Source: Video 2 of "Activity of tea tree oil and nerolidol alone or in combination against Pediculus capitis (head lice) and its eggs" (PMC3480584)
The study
The authors collect head lice (adults and nymphs) and eggs from schoolchildren in central Italy and test in vitro tea tree oil and nerolidol, alone or mixed 1:1 or 1:2. Lice are exposed for 15 min at 35 °C in the dark, washed with water, moved to untreated filter paper and inspected at set times under a stereomicroscope. Vital signs are movements of the limbs or gut, with or without stimulation by forceps.

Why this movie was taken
It records the state of an adult louse and a nymph, in the same field, after 30 min of treatment at condition D4 (tea tree oil 0.5 % plus nerolidol 1 %). No stain or fluorescent marker is described; colours are natural. Single panel, circular field of view; no clock, labels or scale bar. The frame interval is not given. Adult lice are about 2–4 mm long. The match to Video 2 is inferred from file order and the two insects in view.

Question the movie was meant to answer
At this time, does either louse show movement, in which body parts, and do the two differ?

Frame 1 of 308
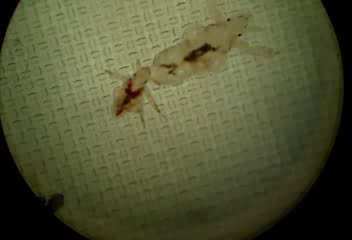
Two human head lice, an adult and a smaller nymph, lie on untreated paper after exposure to tea tree oil plus nerolidol. Both are wingless blood feeders. Central ganglia drive the clawed legs that normally grip hair, while muscle in the gut wall churns the blood meal, so leg and gut movements report whether nerve and muscle still work. Tea tree oil terpenes inhibit insect acetylcholinesterase in other work. Terpenes may also disturb membranes, but this movie cannot identify the mechanism.

The translucent cuticle leaves gut contents visible without stain. The nymph's gut holds red, probably fresher blood, in a forked shape that fits a midgut with paired anterior caeca; its head therefore points toward the adult's hind end. The adult holds darker, broken-up contents, probably more digested blood, and the two dark spots near its far end are probably its eyes. These gut differences may reflect feeding history rather than the treatment.

Both lice have legs extended away from the body and no obvious rupture. Extended legs fit weak or lost posture control, but one still cannot separate paralysis, death or a pause. Later frames must show whether legs or gut move, and in which louse.

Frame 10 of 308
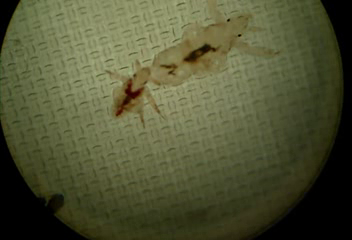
Neither louse visibly moves over these nine frames. The nymph's spread legs keep the same angles and its forked blood meal the same outline, while the adult's outstretched legs, head and broken-up gut contents also hold their positions. The sharper leg tips and the adult's probable antenna, now easier to see beside its eye, reflect clearer image detail rather than limb movement.

So there is no sign yet of motor neurons driving the legs, or of gut-wall muscle pushing blood along, in either animal. This is weak evidence of failure: the frame interval is unknown, and at ordinary video rates this span would last well under a second, short enough to fall between slow gut contractions or isolated leg twitches. No forceps touch the lice, so their response to stimulation is also untested. Paralysis, death and a brief pause all remain possible, and adult and nymph cannot yet be told apart by activity.

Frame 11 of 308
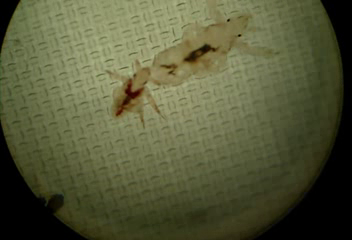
Neither louse moves across this single frame step: the nymph's legs and forked blood meal, and the adult's legs, eyes and gut contents, all stay in place. The adult's probable antenna and the tip of its outstretched leg look fainter, but this is a loss of image detail, since the leg keeps its angle and nothing has been drawn in.

One step adds almost nothing about the state of nerve or muscle. It could catch only a fast leg twitch under way, and there is none; a slow wave of gut contraction would barely shift the blood over so short a span. Stillness therefore remains compatible with paralysis, death or a pause in both animals, with no difference yet between adult and nymph.

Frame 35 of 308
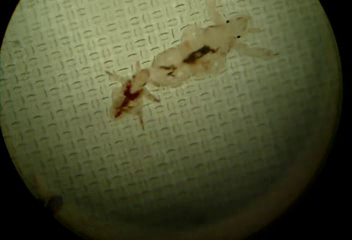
The nymph is alive: it draws in one leg while the rest of its body stays put. The front-most visible leg on one flank stays extended at first, then shortens and folds toward the thorax over roughly ten frames, and remains folded at frame 35. Its neighbour behind and the legs on the other flank hold their positions, so drift of the paper cannot explain it, and no forceps are visible.

The leg most likely bends because motor neurons in the thoracic ganglia are still firing its flexor muscles; passive recoil is less likely after the earlier stillness. A single flexion without steps or body displacement fits residual, poorly coordinated activity, though one movement cannot prove impairment. The forked blood meal shows no clear gut contraction.

The adult's legs and gut contents do not clearly move, and a slight head shift is too small to call. The nymph's earlier stillness was therefore a pause, and the two lice now differ in visible limb activity.

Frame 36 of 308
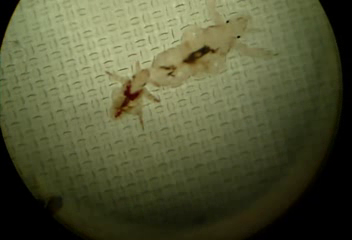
Neither louse visibly moves over this single step. The nymph's drawn-in leg stays folded, neither extending again nor flexing further, and its other legs and forked blood meal hold their positions. The earlier flexion took about ten frames, so one frame is too short to tell whether the flexor muscle is still holding the leg or the leg is simply resting where it stopped. It is also too short to show whether that movement belongs to a repeated rhythm.

The adult's outstretched legs, head and gut contents also stay in place. Its antenna and leg look fainter only because the image has lost detail, as the leg keeps its angle. The contrast between the animals therefore still rests on the nymph's one flexion. The adult's stillness, with no forceps applied, does not yet separate paralysis or death from a pause.

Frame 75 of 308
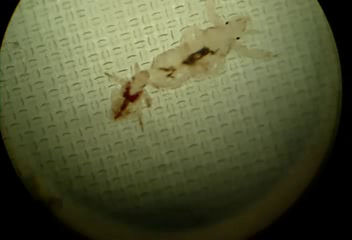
The nymph pulls the same leg in again, so its earlier flexion was not an isolated twitch. The leg, held steady at first, starts back at about frame 54, swings rearward and shortens toward the thorax by about frame 69, then stays close to the body through frame 75. The extended leg behind it and those on the opposite flank keep their posture, and a small shift of the whole view cannot bend one leg alone.

A second structure moves during the same pull. A pale, dark-edged strip that crosses the hind part of the blood meal slides rearward between about frames 58 and 66 and loses its sharp edges. It is probably a hind leg folded across the abdomen, although a narrowing in the gut wall shifting rearward could look similar.

A second pull after a pause of about 20 frames, with no forceps in sight, suggests motor neurons are still firing in bursts to that leg's flexor muscles. If the strip is a leg, a second leg circuit is active almost at once, yet no step follows. Lack of stepping or any gain in ground fits failing coordination between leg circuits, probably from the treatment, though there is no untreated louse here for comparison.

The adult's legs and gut contents move only with the view, so its longer stillness strengthens the contrast but does not prove death.

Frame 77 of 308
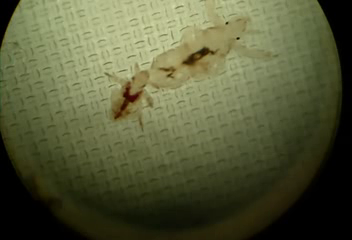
The nymph appears to start letting its drawn-in leg back out. The leg stays folded from frame 75 to 76, then by frame 77 its outer part has swung a little away from the thorax and looks longer. The leg behind it, the opposite legs and the adult all keep their places, so this is not a shift of the view.

This would be the outward phase missing between the two earlier pulls. It probably means that flexor drive has eased, and either extensor muscle or elastic recoil of the joint is opening the leg. If so, the leg is cycling rather than locked in flexion, but one small step cannot separate active extension from passive release, and later frames need to confirm it.

The nymph's forked blood meal keeps its outline, and the adult's legs and gut contents stay still, so the activity seen in this step is in this leg alone.

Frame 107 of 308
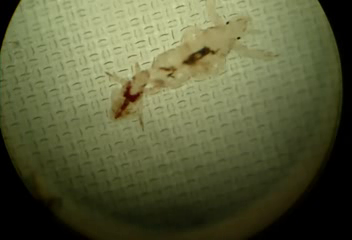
The nymph completes the outward phase of its leg cycle, confirming the release that was only hinted at in frame 77. The front-most visible leg swings forward past the head, and by about frame 87 its outer part lies across or against the adult's hind end, where it stays with little change through frame 107. The new dusky patch there is probably this leg's tip, not blood moving in the adult's gut.

The leg is therefore not locked in flexion. A quick swing followed by a hold probably reflects motor neurons switching from flexor and backward-pulling muscles to their antagonists, although elastic recoil of the joint could contribute. The nymph's other legs hold their places and its body gains no ground, so this still looks like one leg cycling alone, not walking.

The nymph's blood meal shows no clear contraction. The adult's legs and gut contents stay still, and it shows no visible response to the nymph's leg at its hind end, though such light contact is a poor substitute for forceps.

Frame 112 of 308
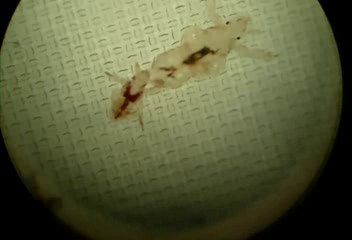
Neither louse visibly moves over these five frames. The nymph's front-most visible leg apparently remains forward against the adult's hind end, where the dusky patch taken as its tip keeps its place. Its other legs and forked blood meal also hold their positions.

The leg has now rested there for about 25 frames, longer than the first pull took, so the nymph appears to alternate brief strokes with pauses rather than cycle continuously. That pattern suggests intermittent bursts from its motor neurons, but the pause cannot show whether muscle tone is holding the leg or it is simply lying where the swing left it. Another pull would show that the circuit can still restart.

The adult's legs, head and gut contents also stay still, with no visible reaction to the probable contact. This short span adds little to the contrast between the two and still cannot separate paralysis from death in the adult.

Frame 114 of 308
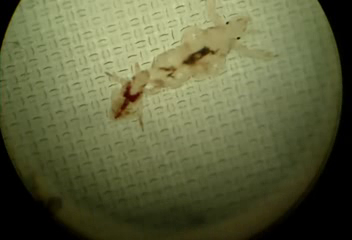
The nymph's forward leg makes a small adjustment. The dusky patch taken as its tip, steady until frame 113, shifts slightly toward the adult's near flank by frame 114, while the nymph's other legs and blood meal and the whole adult stay put. Because nothing else moves with it, this is not a shift of the view.

The leg is therefore not simply lying where its swing left it: a brief twitch, probably a short burst to one muscle of the leg, still reaches it after about 25 frames of rest. The adult shows no spontaneous limb or gut movement and no visible reaction to the probable contact, but without a forceps test this cannot separate deep paralysis from death.

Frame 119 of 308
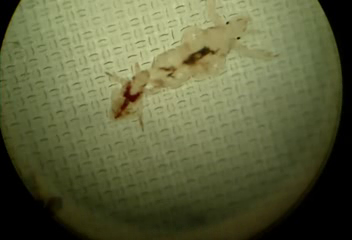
Neither louse visibly moves over these five frames. The nymph's forward leg apparently still rests against the adult's hind end, where the dusky patch taken as its tip stays put after its small shift, and its other visible legs hold their angles. A twitch followed by renewed rest fits motor output arriving in brief, separate bursts, but five frames cannot tell whether another will follow.

The nymph's blood meal keeps both arms of its fork and its tapering rear end, with no narrowing that travels along it, so gut-wall contraction remains undetected, though a slow wave could escape so short a span. The adult's legs, head and broken-up gut contents also stay in place. The contrast between the animals still rests on the nymph's leg movements, and the adult's state remains unresolved without a forceps test.

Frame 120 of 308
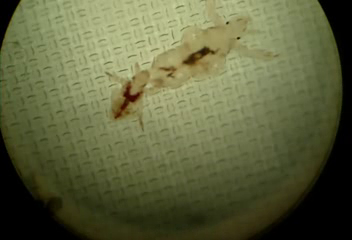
The nymph's forward leg starts to move again. Within this single step the dusky patch taken as its tip shifts inward across the adult's hind end, toward the adult's midline, while the nymph's other legs, its blood meal and the adult's own gut contents stay in place. The patch alone changes beyond the ordinary flicker in image detail.

A fresh shift only six frames after the last small one suggests the motor neurons to this leg are still active, and that the leg was pausing between bursts rather than falling silent. One step cannot show how far the movement will go, or whether muscle is swinging the leg forward or a loaded joint is releasing. The adult does not react visibly to the leg moving against it; without forceps stimulation, deep paralysis and death remain equally open.

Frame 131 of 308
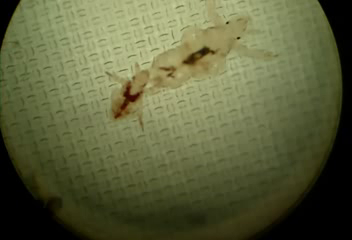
The nymph's forward leg continues the shift that began at frame 120. The dusky patch taken as its tip slides further inward across the adult's hind end until about frame 126, then holds its new place through frame 131. The nymph's other visible legs keep their angles and its body gains no ground.

This is a small, slow stroke, much shorter than the earlier pulls or the forward swing, and it moves the leg further toward the nymph's own head line. Weak drive to the muscles that carry the leg forward would explain it, and the leg then staying put suggests either continued muscle tone or simple friction against the adult. Motor output to this leg has therefore not run down.

The nymph's forked blood meal shows no travelling constriction. The adult's legs, head and broken-up gut contents stay in place while the leg moves across it, so it still shows no spontaneous movement and no visible response. Without forceps stimulation, deep paralysis and death remain unseparated.

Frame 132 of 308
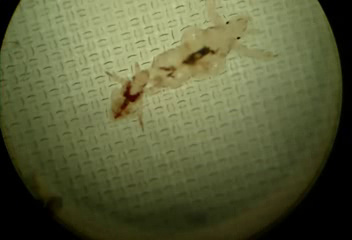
Neither louse visibly moves over this single step. The nymph's forward leg apparently rests at its new place further across the adult's hind end, its other visible legs keep their angles, and its forked blood meal keeps its outline. The adult's outstretched legs, head and broken-up gut contents also hold their places; the only differences are as large in the bare paper as in the animals.

The nymph's rest since its last small stroke is only about six frames long. One step could hide the start of another stroke and cannot show whether its motor neurons are between bursts or falling silent. The adult still shows no spontaneous limb or gut movement, which without forceps stimulation fits deep paralysis as well as death.

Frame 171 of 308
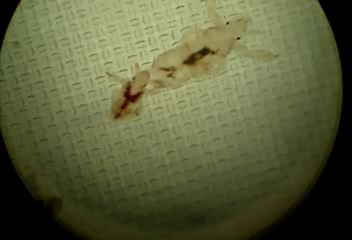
The nymph draws in a second extended leg, so more than one leg circuit is working. First the forward leg slips back: between about frames 141 and 143 the dusky patch at the adult's hind end returns toward the adult's near flank, undoing its earlier small shift. Then the leg behind it on the same flank, which had held its angle until now, shortens from about frame 152, folds against the abdomen by frame 156 and remains there at frame 171. A small dark mark at the body edge is probably its folded tip. The body and opposite legs stay in place, and no forceps are visible.

The second leg's stroke takes about five frames, faster than the earlier pulls, which fits a burst from motor neurons to that leg's own flexors. Activity passes from one leg to the next after only about ten frames, but the two movements do not combine into a step, so the thoracic leg circuits fire without walking coordination.

The nymph's blood meal shows no clear contraction, and the adult still shows no spontaneous limb or gut movement.

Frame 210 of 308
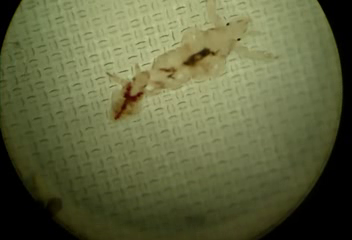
The nymph folds its second leg further in. The small dark mark taken as the folded tip stays at the abdomen's edge until frame 190, then jumps toward the gut by frame 192 and merges by about frame 198 with the lower edge of the blood meal's nearer arm, where it stays through frame 210. The opposite legs hold their angles and the front-most leg shows no new stroke.

Most of this stroke is over in two frames, about 35 frames after the leg was first drawn in. It is probably another flexor burst to the same leg, tightening a joint that was already bent. The nymph is therefore still active, in short, widely spaced bursts.

The near arm of the blood meal begins to look thinner only once the leg has reached it, and no narrowing travels along the gut. The folded leg probably covers or presses on that arm, which would explain the thinning better than a contraction of the gut wall, although a local squeeze cannot be excluded.

The adult's legs and gut contents still show no spontaneous movement, leaving paralysis and death unresolved.

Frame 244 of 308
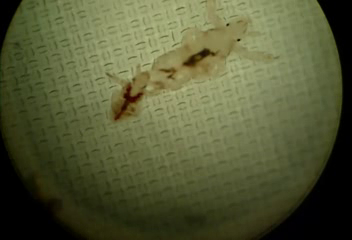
The nymph stirs on both flanks late in this interval. Its second leg stays tucked against the near arm of the blood meal until about frame 233, then slips away from it, and by frame 244 the leg's pale and dark strips lie between that arm and the rear of the abdomen. Over the same frames the slender appendage beside the head on the opposite flank, probably the front leg though possibly an antenna, bends toward the head between about frames 234 and 240, then partly straightens by frame 244. The paper marks beside it do not move.

Motor output is therefore not confined to one side. Two small movements in the same few frames, on opposite flanks, suggest that activity in the thoracic ganglia rose together after a pause of about 35 frames, yet again without a step.

The near arm of the blood meal is thinnest while the leg lies against it, about a tenth to a sixth narrower than before, and starts to regain width as the leg leaves. Lasting tens of frames and tied to the leg, this thinning is probably cover or pressure from the leg rather than gut-wall contraction.

The adult's legs, head and gut contents remain still; without forceps, its paralysis and death remain unresolved.

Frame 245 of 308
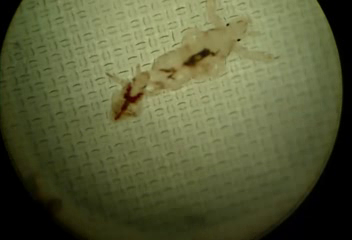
The nymph's second leg swings away from its blood meal within this single step. The strips of the folded leg that lay close to the near arm of the gut at frame 244 are gone by frame 245, and a darker band has appeared further back across the abdomen, close to where the leg lay when it was first drawn in. The change is several times larger than anything in the bare paper or in the adult, so it is a movement of the leg.

The slow slip of the preceding frames has thus ended in a quick release. Either extensor muscle opens the joint, or flexor drive stops and a leg held under tension springs back; the speed fits both. The opposite legs hold their positions in this step and the forked blood meal keeps its arms and tapering rear end.

The adult's legs, head and broken-up gut contents also stay in place. Its lack of spontaneous movement still fits deep paralysis as well as death without a forceps test.

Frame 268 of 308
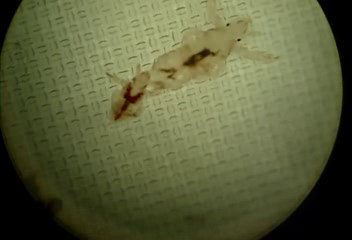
The nymph settles after its second leg's release. That leg completes its backward swing by frame 246, lying as a dark-tipped band across the abdomen near its edge, and then stays there to frame 268. The slender appendage beside the head on the opposite flank makes at most a small further bend, and the front-most leg keeps its place against the adult's hind end.

About 20 frames without a clear stroke is no longer than several earlier rests, so this quiet does not yet suggest that its motor output is failing. The near arm of the blood meal has its earlier thickness again now that the leg no longer lies against it. That supports cover or pressure from the leg as the cause of its thinning, and no constriction travels along the gut.

The adult's legs, head and gut contents stay still, leaving deep paralysis and death unresolved without forceps stimulation.

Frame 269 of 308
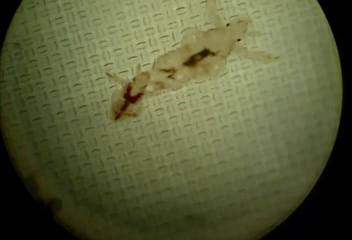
Neither louse visibly moves over this single step. The nymph's opposite legs keep their angles, the second leg stays folded across the abdomen near its edge, and the blood meal keeps both arms of its fork; its tapering rear part looks slightly duller, but its outline does not narrow or shift, so this is not gut contraction.

The nymph's second leg has now rested for about 23 frames, within the range of its earlier pauses, so its motor neurons are most simply read as being between bursts. The adult's legs, head and broken-up gut contents also stay in place. Its lack of spontaneous movement still fits deep paralysis as well as death without a forceps test.

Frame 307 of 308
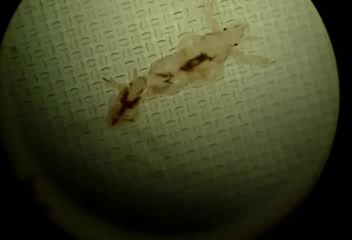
The nymph is still moving near the end of the recording. Its front-most leg, apparently at rest against the adult's hind end, reaches further along the adult between about frames 285 and 298, so that the dusky patch taken as its tip lengthens toward the adult's gut contents. The slender appendage beside the head on the opposite flank also shifts slightly. The second leg stays folded across the abdomen. In the last frames both lice and the paper shift together as the lighting dims, so neither animal has crawled.

Motor output has therefore not run down; it keeps arriving in small bursts to different legs. The nymph's blood meal darkens with the lighting but shows no travelling constriction.

Across the movie, the nymph moves two legs on one flank repeatedly and an appendage on the other, without walking, so several motor circuits and leg muscles still work. The adult shows no clear limb or gut movement. The treatment probably left the nymph impaired rather than motionless, and how that counts depends on the rule: another louse assay scores animals with only minimal leg, antennal or gut movement as dead [PMC2800103]. Without forceps stimulation or an untreated louse, neither the adult's death nor an age-related difference in sensitivity is established.

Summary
A louse's legs move when motor neurons in its thoracic ganglia fire leg muscles; gut-wall muscle separately churns the blood meal, visible through the cuticle. Both lice start still, legs extended (frame 1). The nymph then draws in the front-most visible leg on one flank (about frames 22–32) and again (54–69), while a pale strip across its hind gut, probably a folded hind leg, slides rearward (58–66). It swings the front leg forward (77–87), apparently against the adult's hind end, and shifts it slightly there (frames 113–114, 119–126 and 141–143). It draws in the leg behind (152–156), folds it further (190–198) and releases it (234–246, mostly between 244 and 245). An appendage beside the head on the opposite flank bends at about 234–240. The front leg reaches further along the adult at 285–298. The nymph never walks. The adult shows no clear limb or gut movement, and neither gut shows a travelling contraction. Several of the nymph's motor circuits and leg muscles therefore still work, in short, separate bursts that continue to the end. Treatment probably caused the loss of coordination, but no untreated louse is shown and the frame interval is unknown.

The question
The movie largely answers it for spontaneous movement. The nymph moves: its front-most visible leg at frames 22–32, 54–69, 77–87 and 285–298, with small shifts between; the second leg on that flank at 152–156, 190–198 and 234–246; and, slightly, an opposite appendage beside the head from about 234. Frames 1, 75, 119, 171, 210, 268 and 298 show the changed positions. Its near gut arm looks thinner at about 200–240, but only while the folded leg lies against it, so this is probably not contraction. The adult shows no spontaneous movement in frames 1–307; its displacement is shared with the paper. The two therefore differ in visible limb activity. The movie cannot tell whether the adult is dead or deeply paralysed, because no forceps test is seen, and fine twitches or very slow gut waves could be missed.

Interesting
1. *Activity without stepping.* The nymph's legs move mostly one at a time, strongly on one flank and only slightly on the other, and never combine into a step. Treatment may have spared motor neurons and muscle while disrupting the circuits that coordinate legs; the quieter legs may also be resting or stuck. Confidence is high in the pattern, low in the cause. Recording leg-nerve activity in treated and untreated nymphs would test this.

2. *Legs and gut can fail separately.* This nymph moves its legs while its gut shows no contraction. In the study's other movie, a louse with still legs clearly squeezes blood along its hind gut, so such contractions are visible at this image quality. Insect hindgut can contract spontaneously when isolated [PMC3390896], which could let it outlast leg control; in this nymph the gut may simply have been between contractions. Confidence is moderate in the contrast, low in the cause. Longer recordings of treated and untreated lice would help.

3. *What counts as dead.* Another louse assay scores animals with only minimal leg, antennal or gut movement as dead [PMC2800103], whereas the present study counts limb or gut movement as a vital sign. The same nymph might therefore be scored differently. Confidence is moderate, because repeated leg strokes may exceed "minimal". Following such nymphs for hours after treatment would show whether they recover.

